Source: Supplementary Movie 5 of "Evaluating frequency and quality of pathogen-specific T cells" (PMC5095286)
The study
The authors develop a fluorescence microscopy assay in which human CD8 T cells are packed into a monolayer on antibody-coated glass, so that neighbouring cells can present added peptides to each other, and calcium is followed in individual cells.

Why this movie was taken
It is part of applying the assay to blood samples. CD8 T cells purified from frozen blood cells of a healthy donor are loaded with Fluo-4 (green, brighter when intracellular calcium rises). A background image was recorded, then a mixture of peptides was added; from the text this appears to be a commercial pool of 14 human cytomegalovirus peptides, though the caption does not name it. Single panel, same field throughout, 10x objective, one image every 30 s for about 11 min (22 frames). Measurements were made at room temperature. No clock or scale bar is visible. It is not stated whether the first frame is the background image.

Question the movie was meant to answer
Does calcium change in cells of the monolayer after the peptide mixture is added, and if so in how many cells and with what time course?

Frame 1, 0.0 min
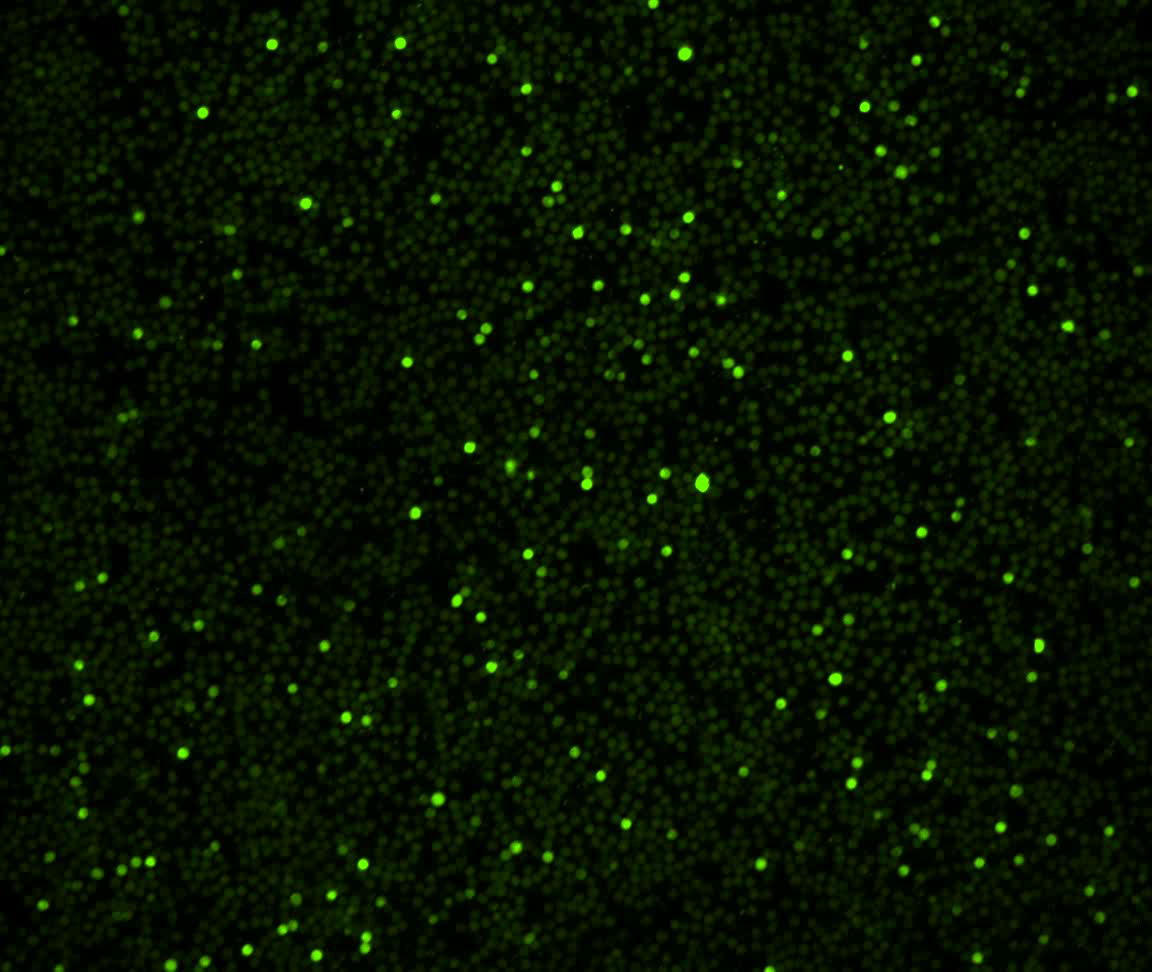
The system is a packed sheet of resting human CD8 T cells held on antibody-coated glass, in which each cell can be both presenter and responder. T cells carry HLA class I, so short peptides added to the medium can bind directly to these molecules and be displayed to neighbours. A cell whose receptor fits one of those complexes is known to signal through Lck, ZAP-70 and PLCγ1. The resulting IP3 releases calcium from the ER, and Orai channels in the plasma membrane then open to sustain the rise, which Fluo-4 reports. Only the donor's few clones specific for the added, probably cytomegalovirus, peptides should respond, so the experiment looks for rare cells that brighten against a silent majority.

At this moment most of the nearly 5,000 cells in view sit at low resting calcium, their Fluo-4 dim and fairly uniform. Scattered among them, roughly one cell in twenty is already bright, mostly singly, with a wide range of intensities. One frame cannot show whether these are antigen responses. They could be cells damaged by freezing and thawing, cells signalling spontaneously or through contact with the antibody, or cells that took up more dye, since Fluo-4 is not ratiometric. If this is the background image, they predate the peptide, and specific responders must be found among cells that are dim now.

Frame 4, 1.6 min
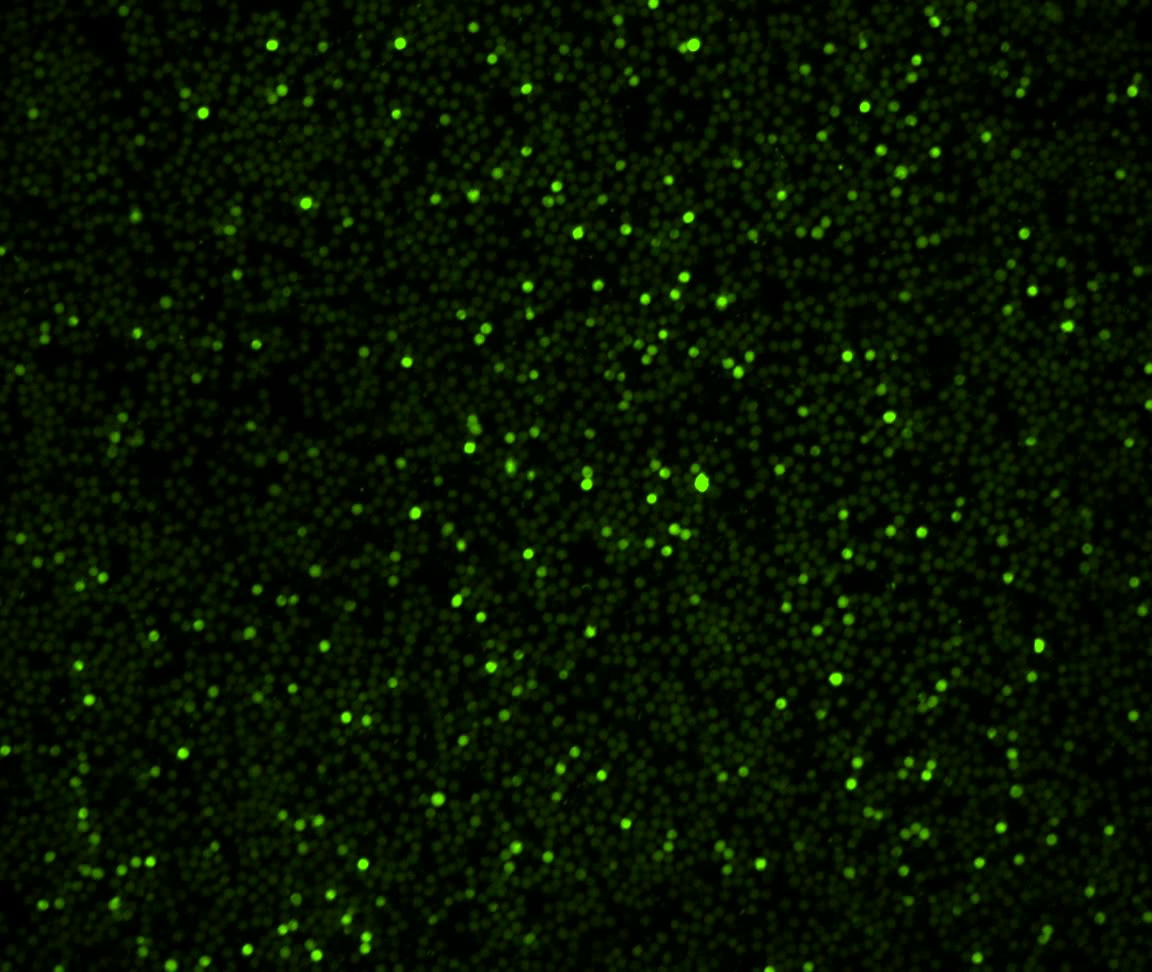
A subset of previously quiet CD8 T cells has begun raising calcium, as expected if their receptors recognise peptides newly bound to neighbours' HLA. Calcium in the sheet is essentially unchanged at 0.5 min, about twenty cells brighten by 1.0 min, and more than a hundred others join by 1.6 min. Most are still dimmer than the brightest early cells, so they may still be climbing. The staggered onset probably combines peptide mixing and HLA loading with each cell's own delay between receptor engagement and store release.

The responders are scattered across the field, with most of their neighbours still dim. That fits clonal recognition better than a general disturbance or a wave passing between cells, although one movie without a no-peptide control cannot prove specificity. The initially bright cells that stay in place hold nearly constant Fluo-4 signal, so they should be excluded from the response. Between 0.0 and 0.5 min four bright cells shift or disappear, as loosely held cells would if liquid was added then, and none does so in the next two intervals. The first frame is therefore probably the background image, which would put the first responses within about a minute of the peptide.

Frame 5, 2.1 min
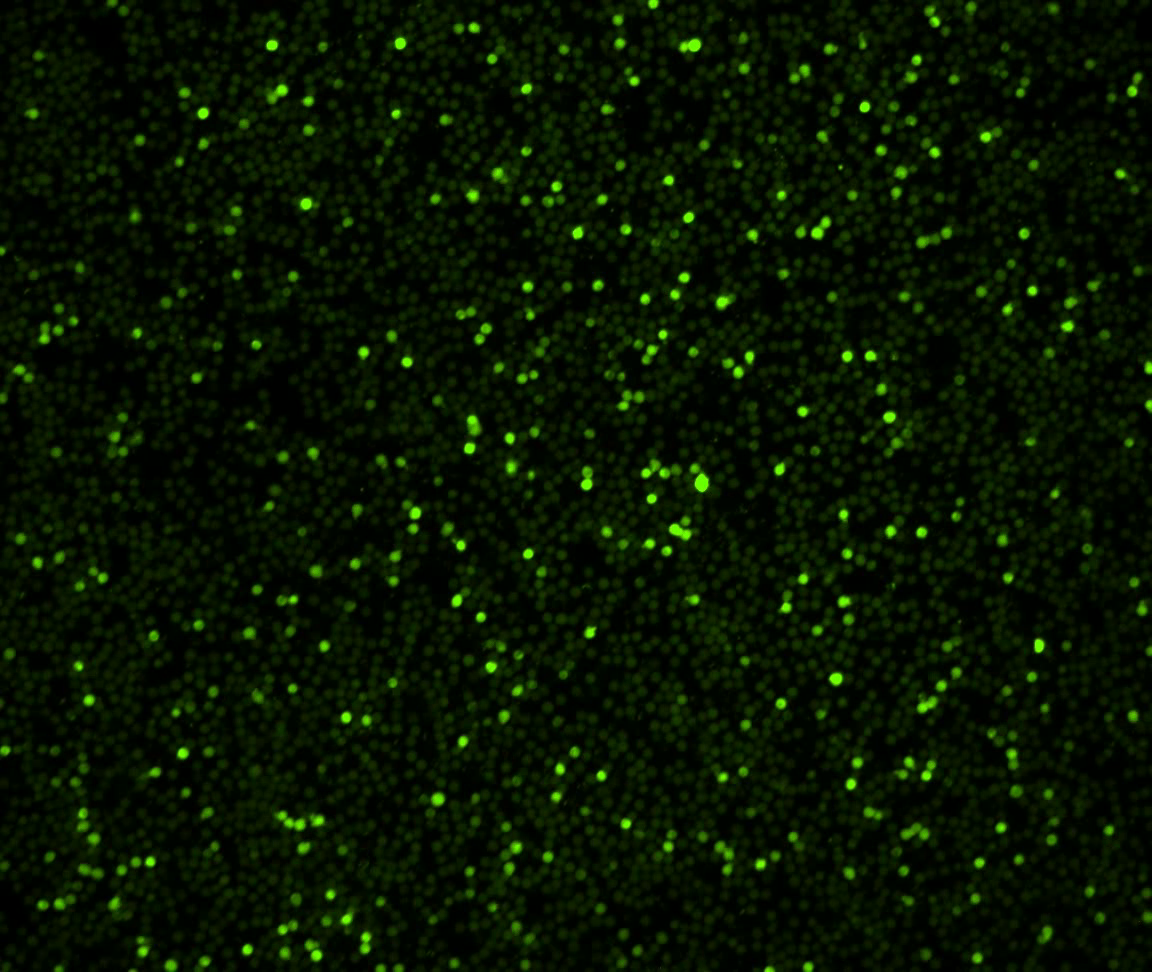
The response is still recruiting: more CD8 T cells have left resting calcium in these 30 s, while many that began by 1.6 min have climbed further. This supports the earlier guess that those dimmer cells were mid-rise. In a single cell the climb can thus span more than one frame, as expected if ER store release is followed by Orai influx, though Fluo-4 cannot separate the two. Late starters probably met enough peptide-loaded HLA later, or have receptors that bind it more weakly.

New responders appear throughout the field, some beside earlier ones, but most cells touching a responder stay dim, so calcium is not visibly spreading from cell to cell. Most of the brightest early cells remain steady. One bright cell in the lower part of the sheet, however, has vanished below its neighbours' level within one interval. It probably detached or ruptured and lost its dye, although a sharp calcium fall is possible.

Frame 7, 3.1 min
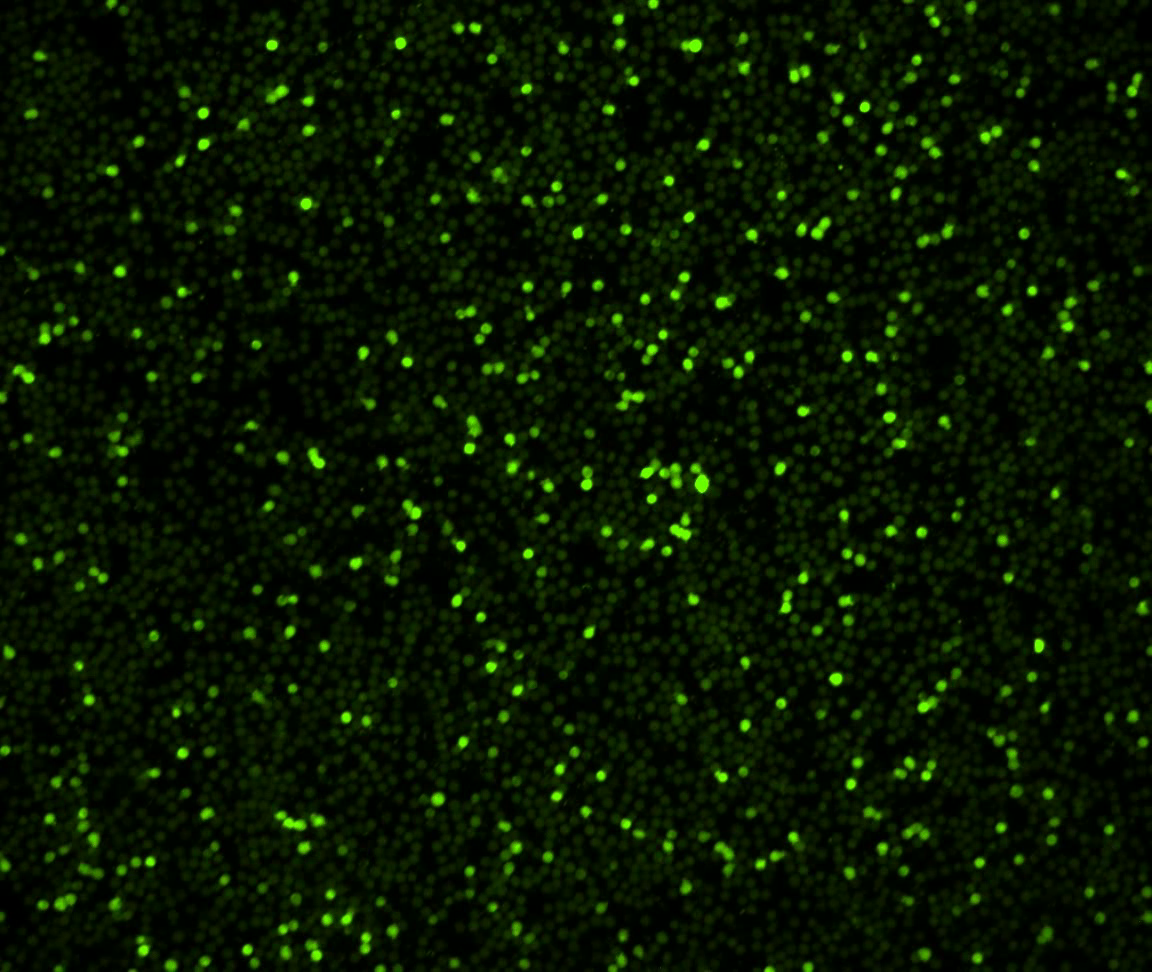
CD8 T cells are still entering the response, while the first few responders are already letting calcium fall. Dozens of new cells have left rest since 2.1 min. Many climb over two intervals, moderately bright at 2.6 min and brighter at 3.1 min; others stay near rest until 2.6 min and then jump within 30 s. A full rise therefore mostly takes from under 30 s to about a minute, and start times now span about two minutes.

About ten earlier responders, including a few in the upper middle of the sheet, dim across both intervals while most others stay high. In these cells calcium is probably being cleared by PMCA and SERCA pumps faster than Orai channels supply it, as when receptor engagement is brief or weak.

Responders are also changing shape. Nearly round at 1.6 min, many are now slightly elongated or irregular, whereas the initially bright cells stay round. This fits T cells spreading or polarising after receptor engagement. Left of centre, one elongating responder points at a resting neighbour, which jumps at 3.1 min to a signal too bright to measure. That could be antigen recognition by the neighbour or damage inflicted by the responder.

Responders remain a scattered minority. In other work, CD8 T cells against single cytomegalovirus peptides range from 0.1 to 25% in carriers (PMC10047643), so this many is plausible.

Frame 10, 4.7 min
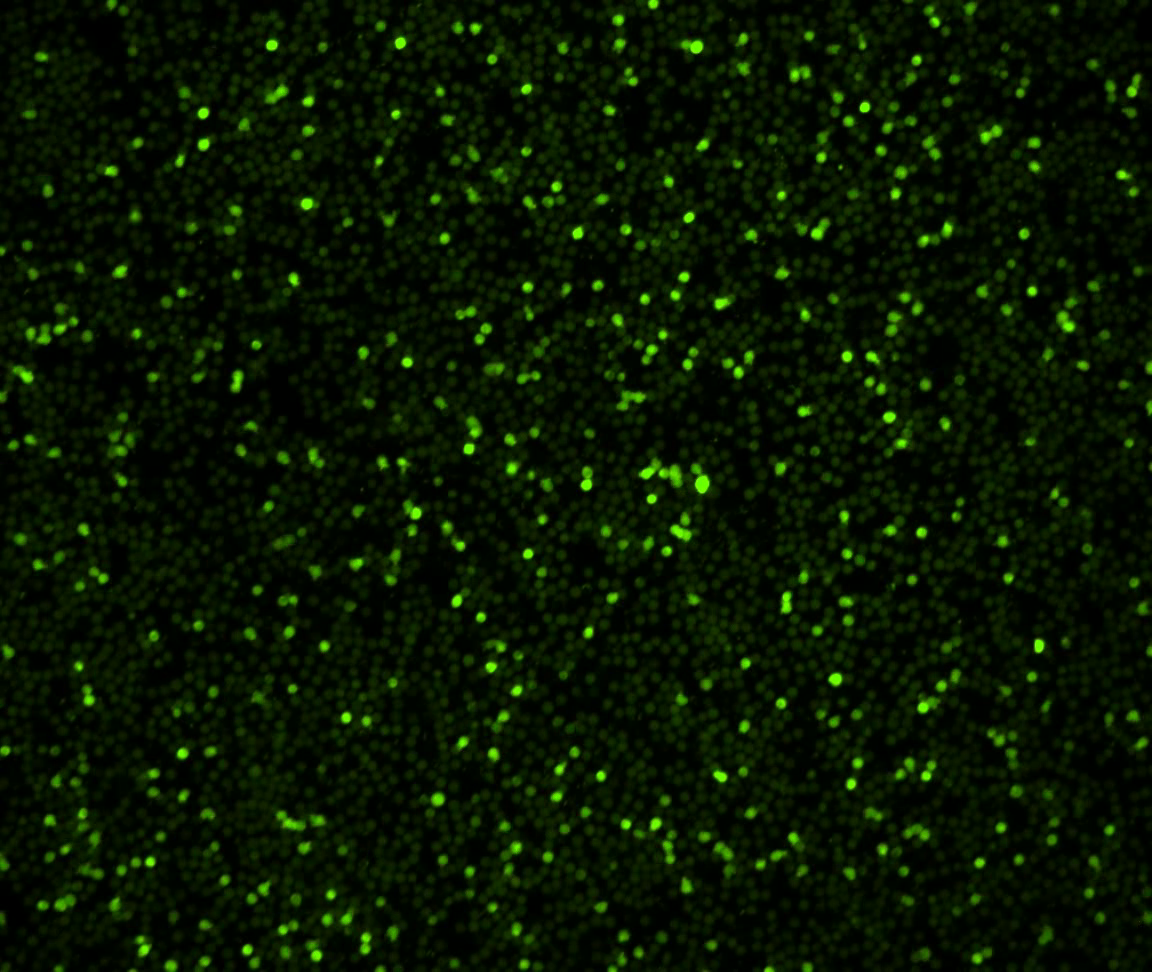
The response is passing from mass recruitment into a phase in which many responding CD8 T cells bring calcium partway down. About half of those raised at 3.1 min lose more than 15% of their added Fluo-4 signal over the next three frames but stay above rest, including a tight row of responders in the lower left; roughly one in six is still climbing. This fits an early peak relaxing toward a plateau, probably as ER stores empty, Orai channels undergo calcium-dependent inactivation and PMCA pumps speed up. The initially bright cells hold steady, which argues against bleaching or focus drift.

Many responders now have clearly elongated or irregular outlines, some drawn out to a point between their neighbours, as expected of T cells spreading or polarising toward cells that display peptide. Their shape does not explain the dimming, because the signal summed over the whole cell falls by a similar amount.

The neighbour that flared at 3.1 min beside an elongated responder has dropped to less than half of that by 4.7 min, a faster fall than in most responders.

Recruitment continues more slowly, with about forty scattered cells newly rising over these 1.5 min. Some, such as a pair left of centre, are near rest at 3.1 min and clearly bright by 4.2 min. These late starters probably met suitable peptide–HLA later or needed more engagement, so activation and decline now overlap.

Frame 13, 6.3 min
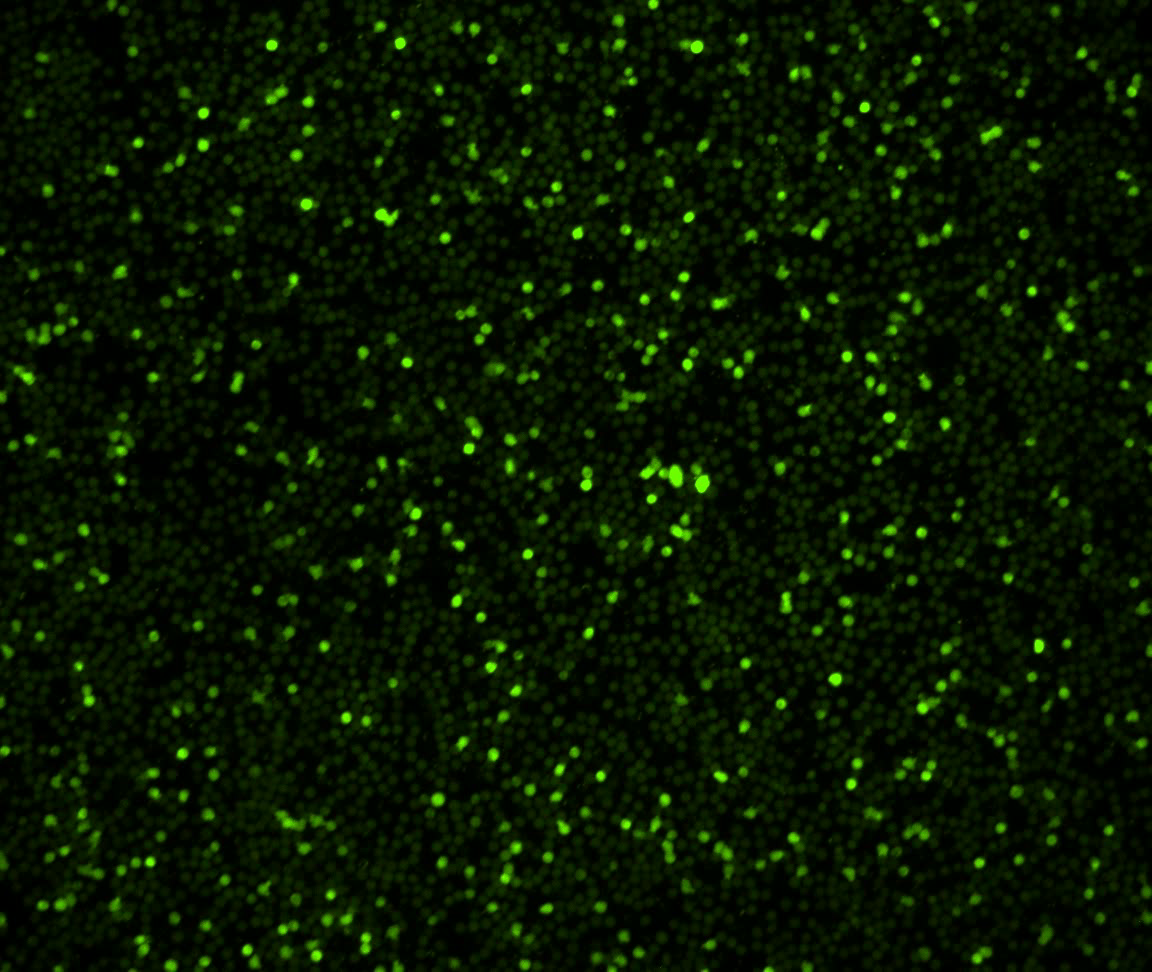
The response is settling into a plateau, with most responding CD8 T cells losing calcium only slightly and remaining above rest over these 1.5 min. The row of responders in the lower left, for instance, is still elevated rather than silent. Pump extrusion and Orai entry are probably now near balance, which would require continuing receptor signals to keep ER stores partly empty. In other work, sustained calcium of this kind keeps calcineurin and NFAT active.

Recruitment has slowed to about twenty cells but has not stopped. A few scattered cells newly brighten, including some near the left and right edges, so some cells cross threshold minutes after the first wave.

Three changes stand out because the cells jump within 30 s to a signal too bright to measure. One is a dim cell in the lower middle, touching a responder, at 5.8 min; by 6.3 min it is already fading. At 6.3 min another flares beside a V-shaped responder in the upper left, and that responder brightens in the same frame. A third flare arises within the central cluster of responders. Each could be a late, strong calcium rise on recognising antigen, or membrane damage done by the responder it touches. Other neighbours stay unchanged, so again no calcium wave follows.

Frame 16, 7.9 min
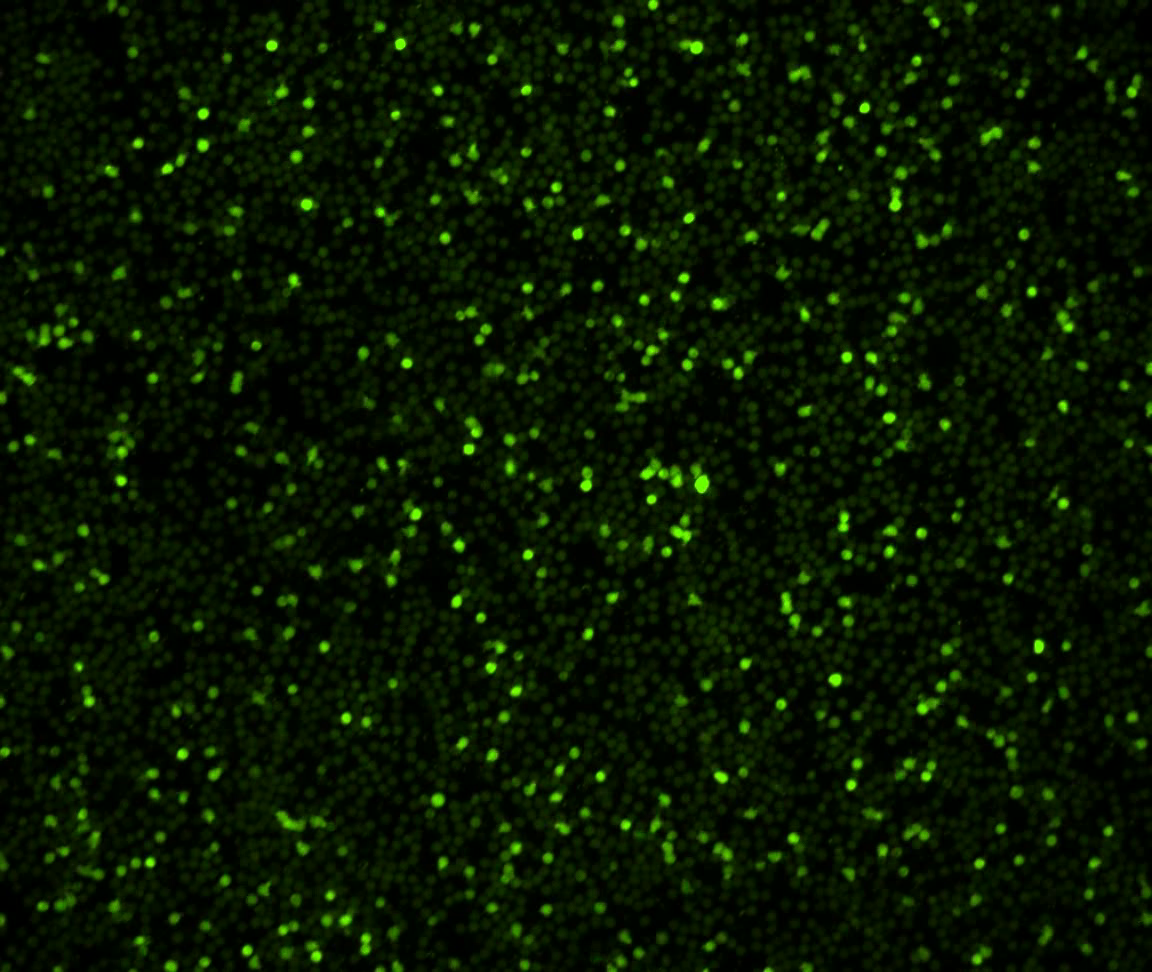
Most responding CD8 T cells are holding their calcium plateau, their Fluo-4 signal constant or slightly lower over these 1.5 min, while isolated cells still start late. One near the right edge is barely above rest at 6.8 min and clearly bright at 7.3 min.

The two cells that flared at 6.3 min decay over minutes. They begin to lose signal between 6.8 and 7.3 min, and about half of the extra signal is gone by 7.9 min. The upper-left one fades where it stands beside the V-shaped responder, whose own brightening has already passed. A cell right of centre flares at 7.3 min and is already dimmer at 7.9 min, and another flares in the upper right at 7.9 min. Both touch cells that were already bright, whereas only about one resting cell in six does.

These could be strong store release followed by slow clearance. A flare beside a responder could also be a perforin hit on a peptide-presenting neighbour. In other work, perforin rapidly raises Fluo-4 signal in target cells (PMC8785960), and nucleated cells can repair such damage by exocytosis (PMC6881447). Fluo-4 alone cannot distinguish these.

A few responders behave differently again, letting calcium fall far and then raising it a second time, as in intermittent receptor signalling.

